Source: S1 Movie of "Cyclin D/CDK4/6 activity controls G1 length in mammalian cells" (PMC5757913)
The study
The authors build a fluorescent reporter of E2F activity and follow it in single living mammalian cells, to study how the length of the G1 phase is controlled.

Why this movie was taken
It is part of the basic description of the reporter. The cells are REF52 rat fibroblasts carrying a stably integrated reporter: a truncated human E2F1 promoter, with E2F binding sites but no Myc site, driving a destabilized mCherry (half-life about 2 h) with a nuclear localization sequence. It is meant to report free E2F, not bound by Rb. Cells were made quiescent by serum starvation (36 h in the methods), then given serum (10% bovine growth serum); no inhibitor is mentioned for this movie. Left panel: transmitted light, labelled "Bright field". Right panel: reporter fluorescence in grey, labelled "E2F1 activity"; brighter means more reporter. Same field in both. Widefield, 20x objective. Printed clock (hr:min) runs from 00:00 to 29:30, 60 frames, about 30 min apart; zero is presumably close to serum addition. No scale bar.

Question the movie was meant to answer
How does the reporter signal in individual cells behave over time after serum is given back, and how alike are the cells?

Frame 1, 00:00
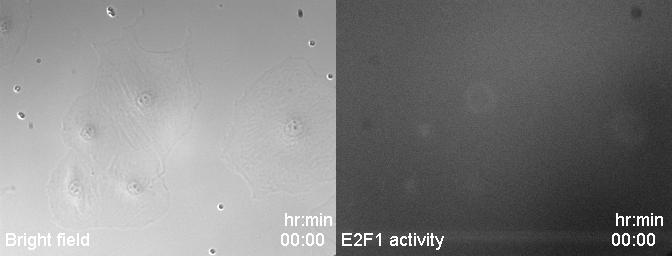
These REF52 fibroblasts are at or near rest, with E2F-driven transcription close to its floor. In quiescent cells generally, hypophosphorylated Rb and its relatives p107 and p130 hold E2F target promoters, including E2F1's own, silent. Serum growth factors signal through Ras-ERK, PI3K and Myc to raise cyclin D; CDK4/6 and then cyclin E-CDK2 phosphorylate Rb, and the freed E2F induces cyclin E and more E2F1, a positive feedback that can make S-phase entry switch-like. Here the E2F1 promoter fragment drives nuclear mCherry. Full E2F1-promoter reporters answer to both E2F and Myc (PMC11236703); because this fragment lacks the Myc site, its output should follow free E2F. The roughly 2 h half-life lets the signal fall as well as rise, though transcription and mCherry maturation delay it. The experiment asks when each cell turns E2F on, how strongly, for how long, and whether its neighbours agree.

At 00:00 a cluster of four cells and a large separate cell lie flat and widely spread, with nucleoli visible and no cell rounded for mitosis. Two clustered cells, the topmost cell's left-hand neighbour and the lowest left cell, carry weak but compact nuclear spots, probably leftover or leaky mCherry. The topmost cell instead shows a ring around a darker nucleus, as expected of perinuclear autofluorescence, and the large cell a broad patch that may be the same.

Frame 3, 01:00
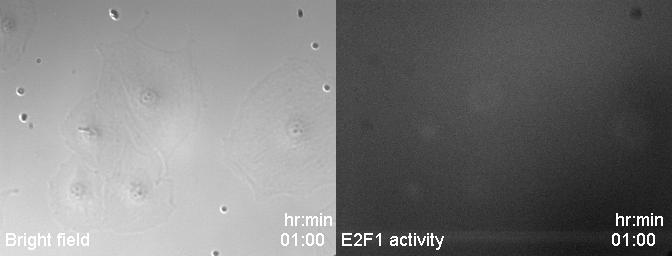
The fibroblasts have not turned E2F on in this first hour: no nucleus brightens. The whole field darkens, including cell-free areas, but mostly as an even loss of background. Against their surroundings the nuclear spots in the left-hand neighbour and the lowest left cell change little, and the topmost cell's ring persists, only slightly weaker, still around a darker nucleus. The spots are therefore probably leftover or leaky mCherry and the ring probably autofluorescence, and the darkening says nothing about E2F activity.

Silence this early is expected. In other serum-stimulated fibroblasts, ERK and immediate-early genes such as Fos and Myc respond within minutes to an hour, but cyclin D has to accumulate over hours before Rb is phosphorylated enough to free E2F. Those steps are invisible to this reporter.

The cells stay flat and spread. The parallel ridges across the topmost cell become fewer and more distinct by 00:30, and its margins shift slightly. This could be actin remodelling under serum-activated Rho and Rac, though a small focus change could also contribute.

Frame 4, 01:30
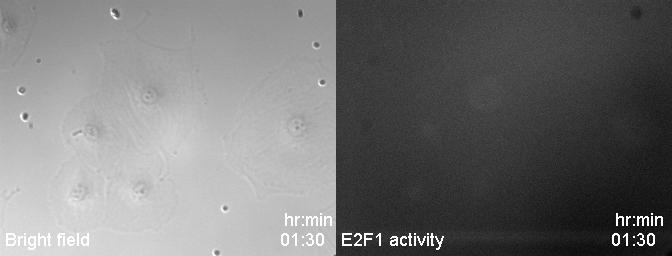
The fibroblasts still hold E2F off: no nucleus brightens between 01:00 and 01:30, in the cluster or in the large separate cell. The nuclear spots in the left-hand neighbour and the lowest left cell weaken relative to their surroundings, as expected if residual mCherry is being degraded faster than it is made, though they are faint and one interval is short. The topmost cell keeps its ring around a darker nucleus, which fits autofluorescence. The whole field darkens again, including cell-free areas, so the overall darkening says nothing about promoter activity.

All the cells stay flat and spread, with nucleoli visible and only small shifts at their margins. No cell has yet responded to serum through E2F. Under that silence they are probably building cyclin D and restarting ribosome and protein synthesis, as other serum-stimulated fibroblasts do in early G1, but neither panel measures this.

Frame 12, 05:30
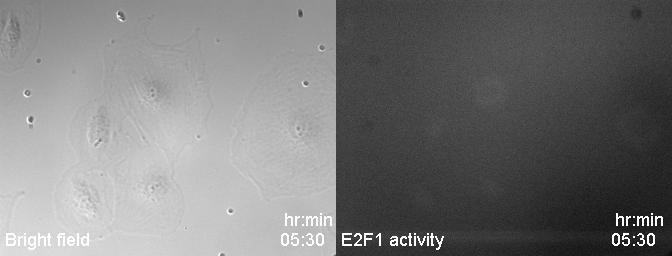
The fibroblasts have begun to change shape well before any of them clearly turns E2F on. From about 03:00 the lowest left cell of the cluster thickens around its nucleus. Its left-hand upper neighbour and the cell at the corner follow by 04:00-05:00, and a cell only partly in view at the upper left edge does the same; by 05:30 they have tall, granular centres. The topmost cell and the large separate cell stay much flatter, so the cells already differ in their serum response. Rho-driven contraction could explain this, with growth or crowding of perinuclear organelles, or a slow focus change, adding to the granularity. It is not mitosis: no cell rounds up fully.

E2F remains off. The compact nuclear spots of the left-hand neighbour and the lowest left cell fall to about half their starting level by 03:00-05:00, as leftover mCherry would without replacement. The topmost cell's ring around a darker nucleus persists, so its trace is still no sign of activation. At 05:30 the corner cell's nucleus is at most marginally clearer. Silence at 5.5 h fits cells still in early to mid G1, probably with Rb still holding E2F.

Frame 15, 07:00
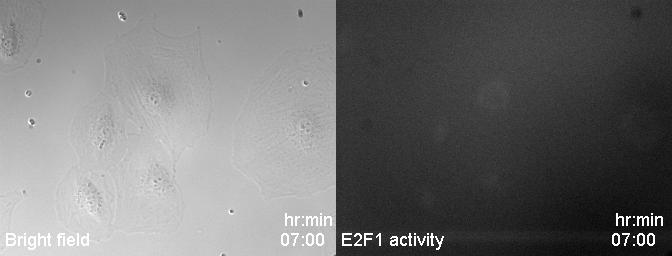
The first weak rise in E2F activity is probably starting. Against their surroundings the nuclear spots of the corner cell, and more slightly the left-hand neighbour and the lowest left cell, stand out better at 06:00-07:00 than at 05:00, although the background falls. They remain close to the noise. In the topmost cell the trace is still a ring around a darker nucleus, which fits perinuclear autofluorescence better than nuclear mCherry, and the large separate cell shows no gain. If this is reporter, cyclin D-CDK4/6 has probably begun to loosen Rb's hold on E2F, and mCherry maturation means transcription started somewhat earlier. The cells are probably in G1, though nothing here marks S phase.

The thickening is partly reversible. The left-hand neighbour keeps a narrow, tall centre until 06:30, then broadens by 07:00, and the corner cell spreads too. Ridges become clearer across the topmost cell, probably actin stress fibres. Fluctuating contraction and adhesion therefore explain the shape changes better than steady growth, and they show no obvious link to reporter level.

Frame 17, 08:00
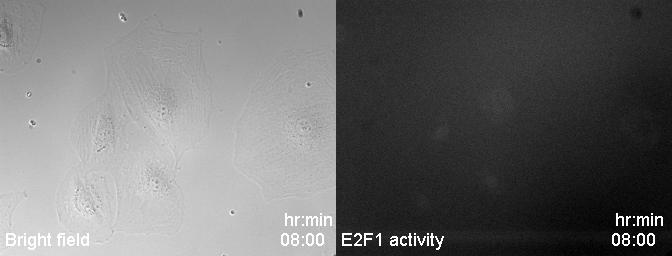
Two of the clustered fibroblasts may now be starting to free E2F. In the topmost cell's left-hand neighbour and in the corner cell, the faint trace tightens into a small spot over the nuclear region by 08:00, while the background dims. A compact spot fits nuclear mCherry better than the earlier haze, though it could still be autofluorescence from organelles packed beside the nucleus. The lowest left cell gains nothing and the large separate cell stays near background, so any onset is already unequal. If it is real, CDK4/6 has probably phosphorylated enough Rb for a little E2F1-promoter output, well short of a switch-like rise.

In the topmost cell, the nucleus and its granular surroundings shift toward the cluster's centre, and the trace moves with them. That ties the trace to the cell rather than to uneven illumination, but it blurs from a ring into a weak patch without brightening, so it is not evidence of activation. All the cells remain spread.

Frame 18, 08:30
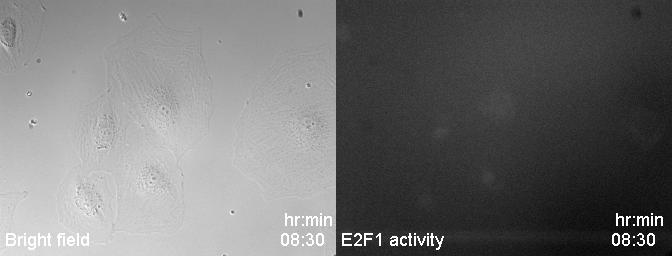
The same two fibroblasts, the topmost cell's left-hand neighbour and the corner cell, hold on to their weak E2F signal without a clear step. Their compact spots persist at 08:30, each lying over the cell's nuclear region; most of their apparent gain is the whole field brightening, since they barely change against their surroundings. Persistence in the same cells is better evidence than brightness. If this is mCherry, Rb is probably only partly phosphorylated, and the E2F-cyclin E feedback has not visibly taken hold.

The cell at the upper left edge now shows a similar compact spot over its nucleus. The topmost cell keeps a broad patch, perhaps a little stronger at its centre, and the lowest left cell a bare trace. The large separate cell shows only a faint arc beside its nucleus, which resembles perinuclear autofluorescence more than a filled nucleus. Any difference in timing between cells is therefore still tentative. All remain spread, with only small shifts in their granular centres, as expected of cells outside mitosis.

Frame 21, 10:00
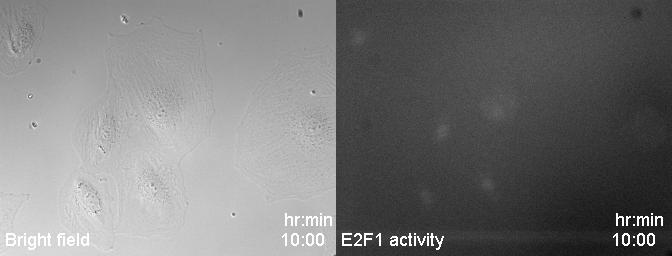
E2F release is now spreading through the fibroblasts rather than staying in two cells. Between 08:30 and 10:00 the nuclear signals of all four clustered cells rise by roughly a third to two thirds against their surroundings, the left-hand neighbour most and the corner cell too. In the topmost cell, a compact centre emerges over the nucleus from about 09:00 within the older haze, as if nuclear mCherry were being added to perinuclear autofluorescence. The lowest left cell also gains a faint nuclear spot. The background lifts too, but uneven gains centred on nuclei make illumination alone an unlikely cause.

A fifth cell, until now cut by the upper left edge, crawls further into view, its spot moving with its nucleus. The large separate cell still shows no filled nucleus, so it lags or lacks working reporter.

Cyclin D-CDK4/6 has probably partly inactivated Rb, with cyclin E-CDK2 feedback still weak. mCherry maturation delays what is seen. All cells stay spread, so none is in mitosis; the reporter does not say whether any has entered S phase.

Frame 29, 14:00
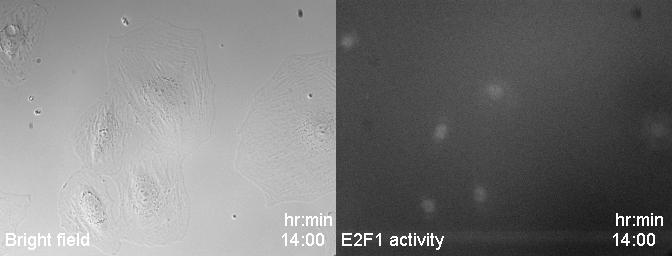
The fibroblasts are now clearly releasing E2F, and all six followed cells have joined. Between 10:00 and 14:00 the reporter fills compact nuclear spots against a fairly steady background. The topmost cell's left-hand neighbour remains brightest of the cluster, but the lowest left cell gains as much, rising about 2.5-fold, while the corner cell, among the first to show signal, gains least, about 1.5-fold. The topmost cell's haze condenses into a nuclear centre, which favours nuclear mCherry over autofluorescence. The incoming cell wanders at the field edge and rises steadily throughout. The large separate cell starts last: a spot appears over its nucleus at about 11:30-12:30 and is obvious by 14:00, so it does carry working reporter and lags by hours.

This reporter cannot tell a gradual onset from a switch: with a 2 h half-life and mCherry maturation, even an abrupt step in transcription would appear as a rise over several hours.

Rb phosphorylation is probably advancing, perhaps with cyclin E-CDK2 now contributing. All cells stay spread, so none has reached mitosis; S-phase entry is not visible here.

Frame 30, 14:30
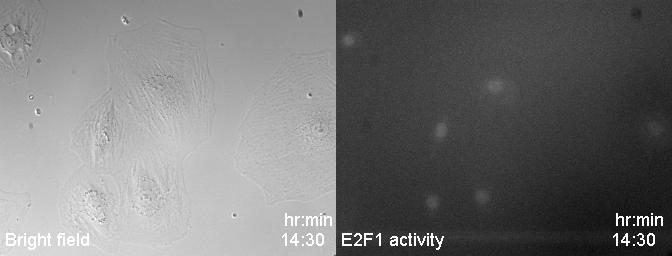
All six fibroblasts keep their E2F programme on, with no clear step up in this half hour. Each nuclear spot persists while the background dims slightly, so mCherry production is at least roughly keeping pace with its degradation. With a half-life of about 2 h, a complete stop in production would cost only around 15% in 30 min, too little to detect here, so a steady spot does not prove steady transcription.

The large separate cell's faint spot is still over its nucleus, which supports its late onset being real. In the topmost cell, the compact centre moves with the nucleus while a weaker haze lies to one side over the granular cytoplasm, fitting nuclear mCherry beside perinuclear autofluorescence. The lowest left cell's spot also follows its shifting nucleus.

The left-hand neighbour remains among the brightest, so the cells share the response but differ in level. All stay spread, with no sign of mitosis.

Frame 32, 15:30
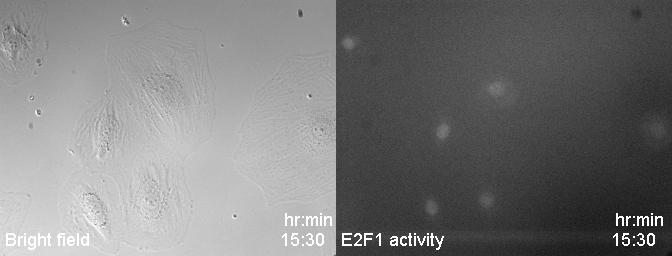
The fibroblasts not only sustain E2F-driven transcription but, in several cells, are still adding reporter. Within this hour the left-hand neighbour, the lowest left cell and the incoming cell brighten by roughly 15-20% against their surroundings, so mCherry production outpaces its loss there. The topmost and corner cells are nearly flat, their production probably just balancing loss. The large separate cell gains a little: its nuclear signal becomes fuller by 15:30, with a faint halo over the surrounding granular cytoplasm that is probably autofluorescence or out-of-focus light, and it is still the weakest. Differences in level therefore persist.

The signals are now clearly filled nuclear ovals, and those of the lowest left and corner cells move with their nuclei, as expected of NLS-mCherry. Output at this level means Rb is probably substantially phosphorylated; the leaders could be in S phase or already in G2, but this reporter does not mark either.

The left-hand neighbour pulls in its outer margin by 15:30, leaving a small tag, and its narrow centre broadens. This is ordinary adhesion turnover and contraction, not mitotic rounding.

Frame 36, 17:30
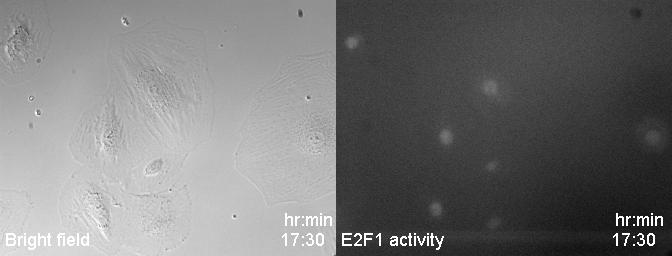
The corner fibroblast divides, showing that it had already replicated its DNA. It is still spread at 16:00. By 16:30 it has contracted into an elongated body on spiky attachments, with a short line across one lobe that is probably its metaphase plate, and by 17:00 two daughters have respread. Its mCherry becomes a broad haze at 16:30 while the whole-cell total stays about the same, as expected when nuclear envelope breakdown frees an NLS protein. The signal then gathers into two small, dim nuclei. Partitioning between daughters can largely explain their dimness, so it does not show that E2F has been shut off.

This cell was among the dimmest yet divides first, so level does not predict progress; timing may, because its nucleus was among the first to show reporter, at about 06:00-08:00. In another movie of this study, a REF52 cell took about 10.5-11.5 h from the first rise of the S-phase marker geminin-GFP to envelope breakdown. On that schedule the corner cell entered S at roughly 05:00-06:00, close to its reporter onset, or it began less deeply quiescent.

The large separate cell, the left-hand neighbour, the lowest left and the topmost cell all gain nuclear signal; none divides.

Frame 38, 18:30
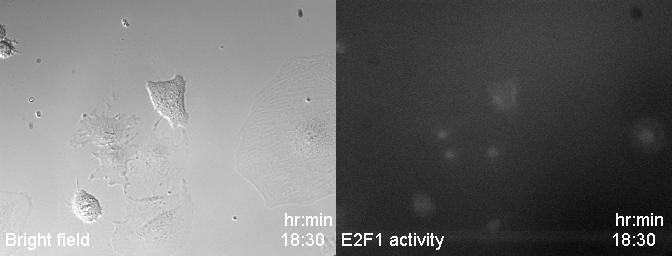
Four more fibroblasts enter or complete mitosis within an hour, so the serum response is strikingly synchronous in five of the six cells. The left-hand neighbour rounds by 18:00, with a central line that is probably its metaphase plate, and by 18:30 has two small nuclei in ruffling, respreading daughters. By 18:30 the lowest left cell has rounded and the topmost has retracted its broad sheet into a compact body. The incoming cell has become two spiky bodies at the field edge, apparently dividing; its nuclear signal and the topmost cell's had already weakened at 18:00, while both were still spread.

mCherry turns to haze in the rounded cells, as expected once the nuclear envelope opens. The whole-cell total barely changes as the nuclear signal drops, so the abrupt dimming is dilution, then partitioning, not E2F shutdown.

With S and G2 of 8-12 h, these cells entered S at roughly 6-10 h, so most of the visible rise probably spanned S and G2, with no fall until mitosis itself. The large separate cell, last to switch on, stays spread with a filled nucleus, so onset time may predict division better than level does.

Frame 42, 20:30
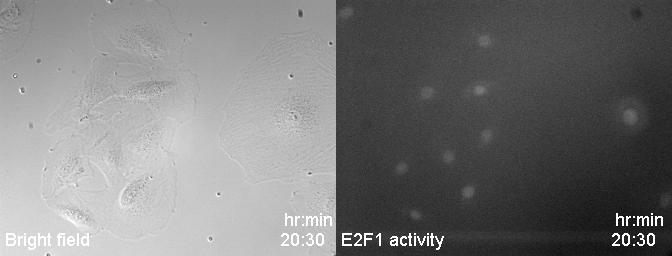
The four clustered fibroblasts have all divided, and their eight daughters probably enter the next cycle with E2F still active. The topmost and lowest left cells, compact at 18:30, are each two daughters with separate nuclei by 19:00. That confirms mitosis and supports reading their haze as mCherry freed by envelope breakdown. The daughters respread quickly, overlapping by 20:30, as cortical tension falls and adhesions reform.

All eight nuclei keep their mCherry, and most become slightly clearer against their surroundings by 20:30. The corner cell's lower daughter nearly doubles in brightness between 19:00 and 20:30, though its body also narrows, which concentrates signal. Without new synthesis, the 2 h half-life would have taken away about 40% of the signal over those 90 minutes, so some production has probably continued. Late mCherry maturation and nuclear re-import could account for part of this. One topmost daughter is brighter than its sister, but it too has a narrow, tall body.

The large separate cell has the brightest nucleus and remains undivided, probably in S or G2, still lagging. Of the incoming cell's presumed daughters, one nucleus is visible at the field edge.

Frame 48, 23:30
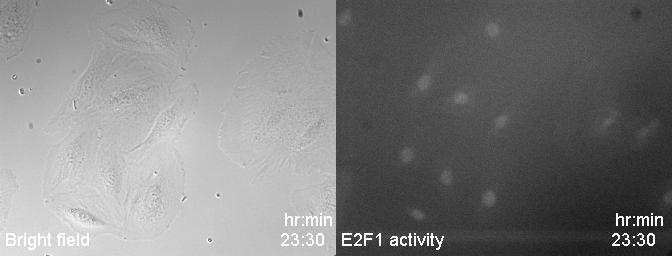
The large separate fibroblast divides, the last of the six followed cells to do so. At 22:00 it gathers its centre around a still-filled nucleus. By 22:30 it has drawn in its margins and its mCherry is a broad haze, with the whole-cell total little changed, and by 23:00 there are two granular bodies. Two daughters respread by 23:30 with dim, elongated signals, probably nuclei re-importing partitioned mCherry.

It divides about 4-6 h after the clustered cells, roughly matching its lag in visible reporter onset. From detectable signal to mitosis takes about 9-11 h in both early and late cells, and the first cell to show reporter was also the first to divide. Variation therefore seems to lie mainly before E2F release, probably in leaving quiescence or in G1. With few cells and onsets near noise, this remains tentative.

The eight older daughters keep broad nuclear signals for three hours, longer than one mCherry half-life, with no sustained fall. Production therefore very likely continues, so their new G1 starts unlike the silent one after starvation, probably with Rb incompletely restored as a brake.

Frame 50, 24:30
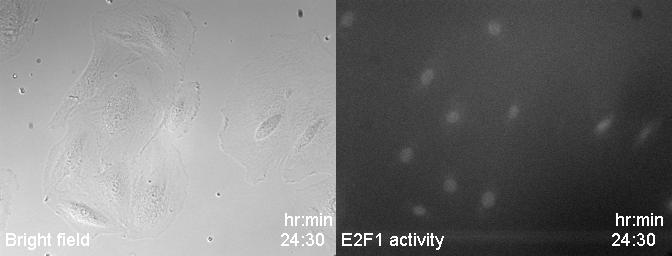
The late-dividing fibroblast's two daughters are rebuilding interphase nuclei and reloading them with mCherry. Their dim streaks at 23:30 tighten by 24:00-24:30 into elongated nuclear signals, clearest in the daughter nearer the cluster. Nuclear re-import probably contributes, and this daughter's centre also narrows into a tall, sharply outlined oval that concentrates the signal, so the gain need not mean new transcription. Its sister stays dimmer, but it lies in a darker part of the field, so unequal E2F activity cannot be inferred. Both keep wide, thin margins, so the central thickening is not another mitosis.

The eight older daughters keep their nuclear signals, fading slightly at most as the background dims. They are now about 5.5-7.5 h past division, around three mCherry half-lives, so without new synthesis only roughly an eighth would remain. This strengthens the case that E2F stays at least partly active. One daughter at the cluster's inner edge retracts into a compact, ruffling body, while her neighbour's nucleus shifts as that cell flattens, consistent with ordinary migration.

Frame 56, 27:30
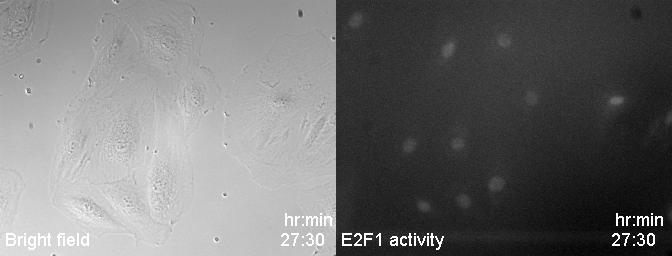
The eight older daughters still produce reporter deep into their second cycle. All keep filled nuclear signals at 27:30, about 8.5-10.5 h after division, when more than four mCherry half-lives should have left about 5% or less without synthesis. E2F has therefore very likely stayed partly free of Rb. None divides. Their levels now drift apart: a daughter of the original left-hand neighbour, which has migrated to the top of the cluster, brightens by about a third since 24:30, several hold steady, and the topmost cell's daughters fall slightly. The inner-edge daughter is the dimmest but changes little as it goes from a compact, ruffling body to a flat one.

The late-dividing fibroblast's daughter nearer the cluster flattens widely from 25:00, while its signal tightens to a bright bar by 26:00 and keeps strengthening. The bar is about as large as the cluster's more compact nuclei, lies over the cell's dense granular centre and has a fainter haze beside it. It is most likely a compact nucleus still gaining mCherry, with autofluorescent organelles in the haze, though the granules could add to it. Its sister drifts out at the edge.

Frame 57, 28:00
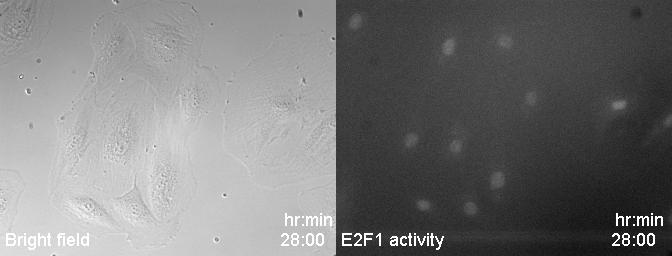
The eight older daughters keep E2F partly active with no step up or down. Their nuclei all stay filled at 28:00; most look slightly clearer, but together and with a brighter field, including cell-free areas. Half an hour is too short for a 2 h reporter to reveal a modest change in synthesis, so this adds persistence rather than a new rate. No cell rounds up; the reporter does not show where each stands in its second interphase.

One daughter at the cluster's lower edge draws in its upper margin to a point, leaving a curved edge, and its nuclear signal shifts with the cell body. This is probably local actomyosin contraction between remaining adhesions, without a reporter response.

In the late-dividing fibroblast's daughter nearer the cluster, the bright bar moves with the dense granular centre and holds its level, as a compact nucleus would; the haze beside it is probably autofluorescence. Its sister's signal shows more fully at the field edge, probably through movement.

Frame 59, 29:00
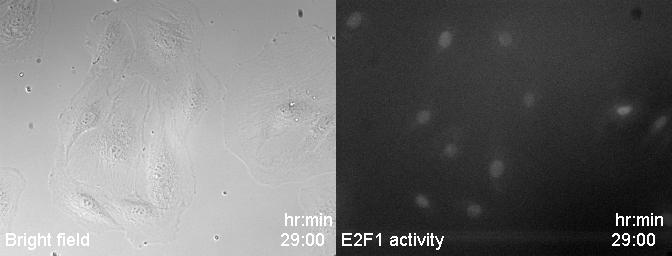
The eight older daughters keep E2F partly active, 10-12 h or more after division, without another mitosis. Their nuclei stay filled at 29:00, though about five half-lives or more would have left roughly 3% or less of the inherited mCherry. Cell-free areas dim, and against their surroundings most nuclei are steady. They differ about twofold: the left-hand neighbour's daughter at the top of the cluster is brightest and the inner-edge daughter dimmest, so cells with a shared history have settled at unequal levels. In the first cycle, visible signal preceded mitosis by about 9-11 h; here it has lasted as long or longer, so a reporter already on at birth probably cannot time the next division the same way.

The daughter at the cluster's left margin moves inward, dragging its nuclear mCherry and leaving a narrowing tail, as expected of rear retraction. The lower-edge daughter's point is gone by 28:30, supporting transient contraction and adhesion release.

In the late-dividing fibroblast's near daughter, refractile granules appear beside the nuclear region, perhaps vesicles or settled debris. Its compact nuclear signal remains the brightest in view, while its sister returns with an elongated signal.

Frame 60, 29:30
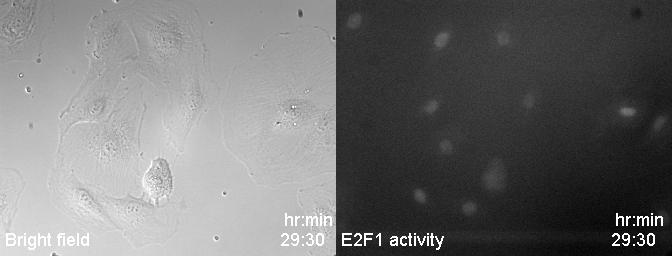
One of the cluster's daughters is probably entering its second mitosis. Followed back, it is the lower daughter of the corner cell, the first cell to divide. Spread at 29:00 with a large, filled nucleus, by 29:30 it has rounded into a tall granular body on short spiky attachments, and its mCherry has become a dim haze filling most of that body. This fits NLS-mCherry freed by nuclear envelope breakdown; a mere retraction should leave the signal nuclear. The summed signal does not fall, so the dimming is dilution, not E2F shutdown. The movie ends before any separation.

Its mother divided at 16:30-17:00, so this mitosis comes about 12.5-13 h later, against 16.5-18.5 h from time zero to mitosis in the clustered mothers. A REF52 cell in another movie of this study needed about 10.5-11.5 h from first geminin-GFP to envelope breakdown, which would leave only an hour or two for G1. E2F still active at birth could explain that shortening, but this is one cell. It was probably already in G2 over the preceding hours.

The other seven keep filled nuclei and remain spread, so second-cycle timing is not uniform. This nucleus was among the brighter ones but not the brightest, and no step in reporter gave warning.

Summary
Serum pushes these resting fibroblasts back into the cycle. From other work, cyclin D-CDK4/6 and then cyclin E-CDK2 phosphorylate Rb and free E2F, which drives the mCherry reporter here. The movie shows only reporter, shape and division. Faint leftover nuclear signal in two clustered cells falls by about half over the first 3-5 h, while several cells thicken from 03:00-05:30. Weak nuclear spots rise from about 06:00-09:30 in the cluster, the corner cell among the first, and from about 11:30-12:30 in the large separate cell; all six followed cells have filled nuclei by 15:30, and most keep brightening until mitosis. The corner cell divides at 16:30-17:00, the other clustered cells by 19:00, and the large cell at 22:30-23:00. At mitosis mCherry spreads through the cell and dims while the whole-cell total holds, as expected after nuclear envelope breakdown. Daughters reform labelled nuclei and keep them for more than four reporter half-lives, so synthesis very likely continues. At 29:30 a daughter of the corner cell rounds, probably for a second mitosis.

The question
Largely answered for these few cells. Individual nuclei go from near background (05:00) to filled (15:30), hold or gain signal until mitosis, and pass it to daughters that keep it (23:30, 29:30). The cells share this sequence but differ in level and timing: the large cell switches on and divides hours after the cluster, while the rather dim corner cell, an early starter, divides first. Detectable signal precedes mitosis by about 9-11 h in early and late cells alike. The late rise and the persistence are clear. Exact onsets, a switch-like or gradual rise, and modest falls are not, because early signals are near noise and mixed with perinuclear autofluorescence, and mCherry matures and decays over hours. Six cells, no unstimulated control and no S-phase or Rb marker in this movie also limit it.

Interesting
1. Daughters appear to be born with E2F active, and one probably re-enters mitosis 12.5-13 h after its mother divided. In human epithelial cells, some daughters are born with Rb already hyperphosphorylated (PMC5608403); the same may shorten G1 here. Persistence is fairly certain, its cause and the short cycle much less so; a dying cell could also round. Test: add a CDK2 or CDK4/6 inhibitor just after division, with a live CDK2 sensor and longer imaging.

2. The large cell's delay before visible signal roughly matches its delay in dividing. Variation may lie mostly before E2F release. Rat fibroblasts leave quiescence at times that reflect their growth and division before starvation (PMC5567331), so history may set the delay. Low confidence: one late cell and uncertain onsets. Test: track hundreds of cells with a PCNA marker from before starvation.

3. No reporter fall precedes mitosis, although repression by E2F7/8, which peak in S phase and are degraded in G2 (PMC6792010), might be expected to lower E2F targets. In the study's geminin movie too, one REF52 cell's reporter keeps rising after geminin appears, until envelope breakdown. The fragment may escape that repression, or mCherry may mask a brief dip. Good confidence in the observation. Test: image nascent reporter RNA alongside endogenous E2F targets, with E2F7/8 knockdown.

